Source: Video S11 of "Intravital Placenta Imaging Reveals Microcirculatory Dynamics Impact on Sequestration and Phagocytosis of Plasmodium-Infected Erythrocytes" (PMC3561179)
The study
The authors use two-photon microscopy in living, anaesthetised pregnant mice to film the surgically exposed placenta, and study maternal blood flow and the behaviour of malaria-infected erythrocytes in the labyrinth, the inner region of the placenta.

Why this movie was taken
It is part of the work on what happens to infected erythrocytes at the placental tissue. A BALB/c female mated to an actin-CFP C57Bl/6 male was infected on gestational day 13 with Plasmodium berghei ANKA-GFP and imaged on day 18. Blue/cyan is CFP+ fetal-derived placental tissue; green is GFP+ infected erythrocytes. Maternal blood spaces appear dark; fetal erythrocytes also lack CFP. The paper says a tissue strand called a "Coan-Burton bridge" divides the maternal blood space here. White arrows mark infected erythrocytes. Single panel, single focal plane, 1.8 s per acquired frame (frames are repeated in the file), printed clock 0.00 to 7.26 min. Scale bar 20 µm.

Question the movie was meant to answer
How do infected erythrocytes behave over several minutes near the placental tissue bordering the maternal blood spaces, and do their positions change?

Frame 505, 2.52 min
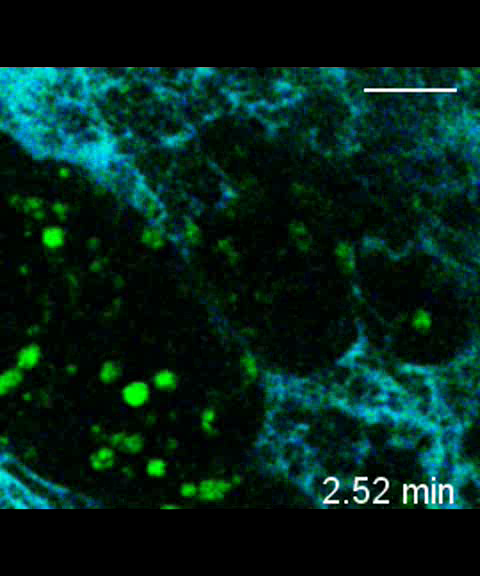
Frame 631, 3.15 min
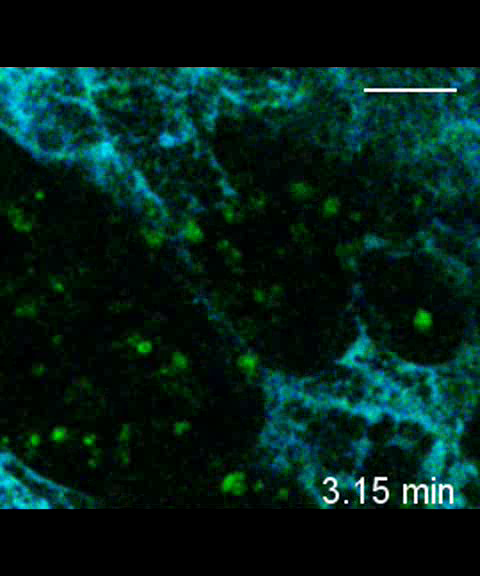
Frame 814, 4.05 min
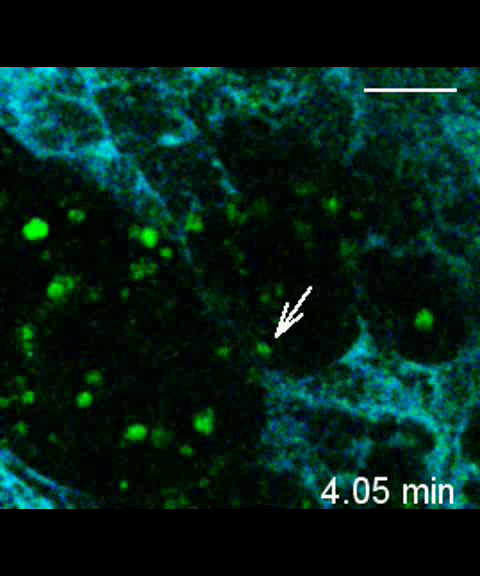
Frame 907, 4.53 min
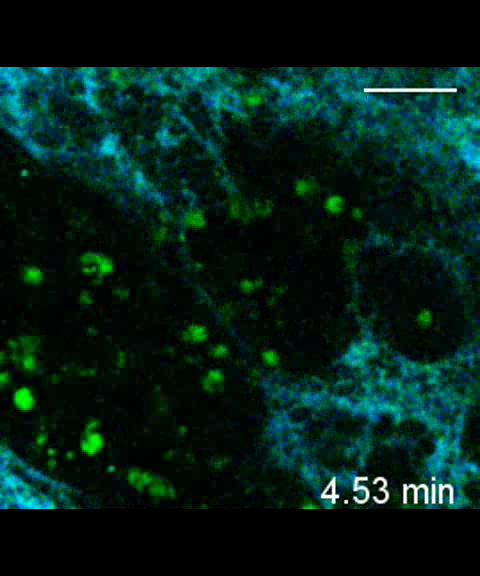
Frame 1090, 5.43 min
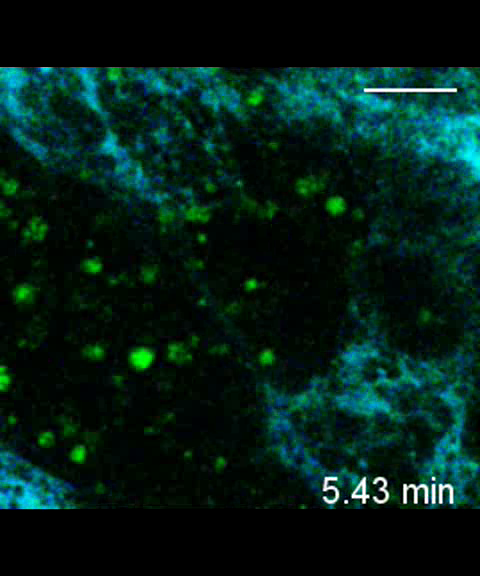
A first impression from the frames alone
A long-held infected cell leaves its site, stretches along the bridge against the lumen stream, and probably crosses it. The first arrowed site is occupied for about 245 s while lumen cells pass. By 4.11-4.14 min the compact bright cell is gone and a lobed GFP+ cell lies a few micrometres along the strand. By 4.35 min this cell is drawn out along the strand, and by 4.47-4.53 min a compact cell rests beyond it where none was seen before. The lumen stream runs the other way, so simple wash-off fails. Inference: the cell squeezes through a gap in the trophoblast strand, is drawn by a pressure difference or local backflow, or rolls on a tether. Retention would then be a reversible, mobile state rather than permanent sequestration.

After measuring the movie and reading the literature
Infected blood cell slips between placental blood spaces
In one event, a malaria-infected blood cell at a thin tissue strand in a living mouse placenta stretches along the strand and an infected cell then comes to rest in the next blood space, which the authors already reported as a crossing.

What cannot be tested comes first. The movie is one plane at 1.8 s, so neither the cell's identity across the strand nor its route can be proved. This is one event in one movie, and it is already published: the text, Figure 8A-B and the S11 legend describe an infected cell held about 250 s that traverses the bridge and rests beyond it.

Seen: a compact bright GFP+ object sits at the strand's upper end until 4.08 min. It becomes lobed, then about 10 µm long with aspect ratio near 3, lying along the strand. After one acquisition with only fragments, a ring and then a compact spot appear on the far side, slowing to rest. Perpendicular position goes from +2.0 to -7.2 µm. The rest site was at background for 148 acquisitions, filled over about 9 s and stayed filled. No large focus jump occurred. Near-strand lumen spots moved the other way in 13 of 14 links, which argues against simple wash-off; after the event 6 of 7 links were reversed.

Four measurements weaken the single-cell story. The launch site stays occupied in 9 of 9 acquisitions after departure, against 1-3 of 9 at control sites. Spots stepped on at and beside the site at acq 111-120, and it brightened before departure, so a later cell may have docked and moved while the resident stayed. The mover's GFP drops from about 50k to 14k. And the rest spot is not alone: of 6 strict step-on spots in the second space, 3 arise at acq 142-150, so a shared disturbance or small depth change may have brought other cells into view. I therefore put the same-cell reading at about 0.65.

The path crosses the strand line about 8 µm along. In three earlier blocks that point was among the poorest 15%, 3% and 2% of the strand in CFP. A stretch that was already thin, absent or out of plane is enough to explain the route. That is an inference from one crossing; the driving force was not tested, and active trophoblast carrying is not excluded.

Of three other movies opened, one (S6) shows a similar arrowheaded cell at a junction, S8 shows retention and S9 release without crossing. Figures 5 and 7 add no further crossing. The searches turned up no other report of such a transfer in the titles and openings shown. The finding is already reported; what I add is caution about identity and a possible crossing point.

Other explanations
1. Two cells, one leaving and one entering the plane: about 0.35. For: GFP loss, gap at acq 146, simultaneous step-ons (3 of 6), and a dim cell at (265,299) fading as the new spot appears. Against: ordered, slowing positions in acq 145-149.

2. The long-held resident stayed and a later, brighter cell moved: about 0.5 (compatible with a crossing). For: occupancy 9 of 9 after departure, step-on at acq 111-120, brightening. Against: the rise was gradual and no arriving cell was seen.

3. Wash-off by the main lumen stream: under 0.05; 13 of 14 links near the strand ran the other way. Flow in the second space was not measured.

4. Large focus or registration jump: under 0.05. A small depth change is not excluded and feeds rival 1.

5. Motion skew as cause of the stretch: under 0.05; the shape lasts about 8 acqs.

6. GFP-laden crawling phagocyte: about 0.05; lobed shape fits, about 2 µm/s is too fast (established knowledge).

7. Beaded chain of 2-3 cells rather than one stretched cell: about 0.35; lobes in acq 138-144.

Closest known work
PMC3561179 (opened; source paper) is the nearest: same event, same conclusion of crossing and renewed retention. It differs in taking one cell held for about 250 s and suggesting an active trophoblast role. Left as new: only cautions on identity and a possible CFP-poor crossing point, n = 1.
PMC6305765 (opened; same group): trophoblast remodelling and parasite uptake; no crossing in the passages read.
PMC6542978 (opened; review): cites the intravital work for slow-flow accumulation; no crossing in the passages read.
PMC2229663 and PMC2680968: seen in search only.
Coan et al. (trophoblast holes, bridges): cited by the source, not opened.

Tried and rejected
- Large focus or registration jump: rejected.
- Repeated acquisitions: none.
- Slow fade-in at the rest site: rejected.
- Main-stream wash-off: rejected.
- CFP gap opened by the cell: not supported; the minimum precedes the event.
- Rest-spot appearance as unique: failed; 3 of 6 strict step-ons in the second space fall at acq 142-150.
- Signal conservation as proof of one cell: failed. ROI signal rose from 106 ± 11k (acq 60-130) to 137-169k (acq 131-144); the final spot is about 14k.

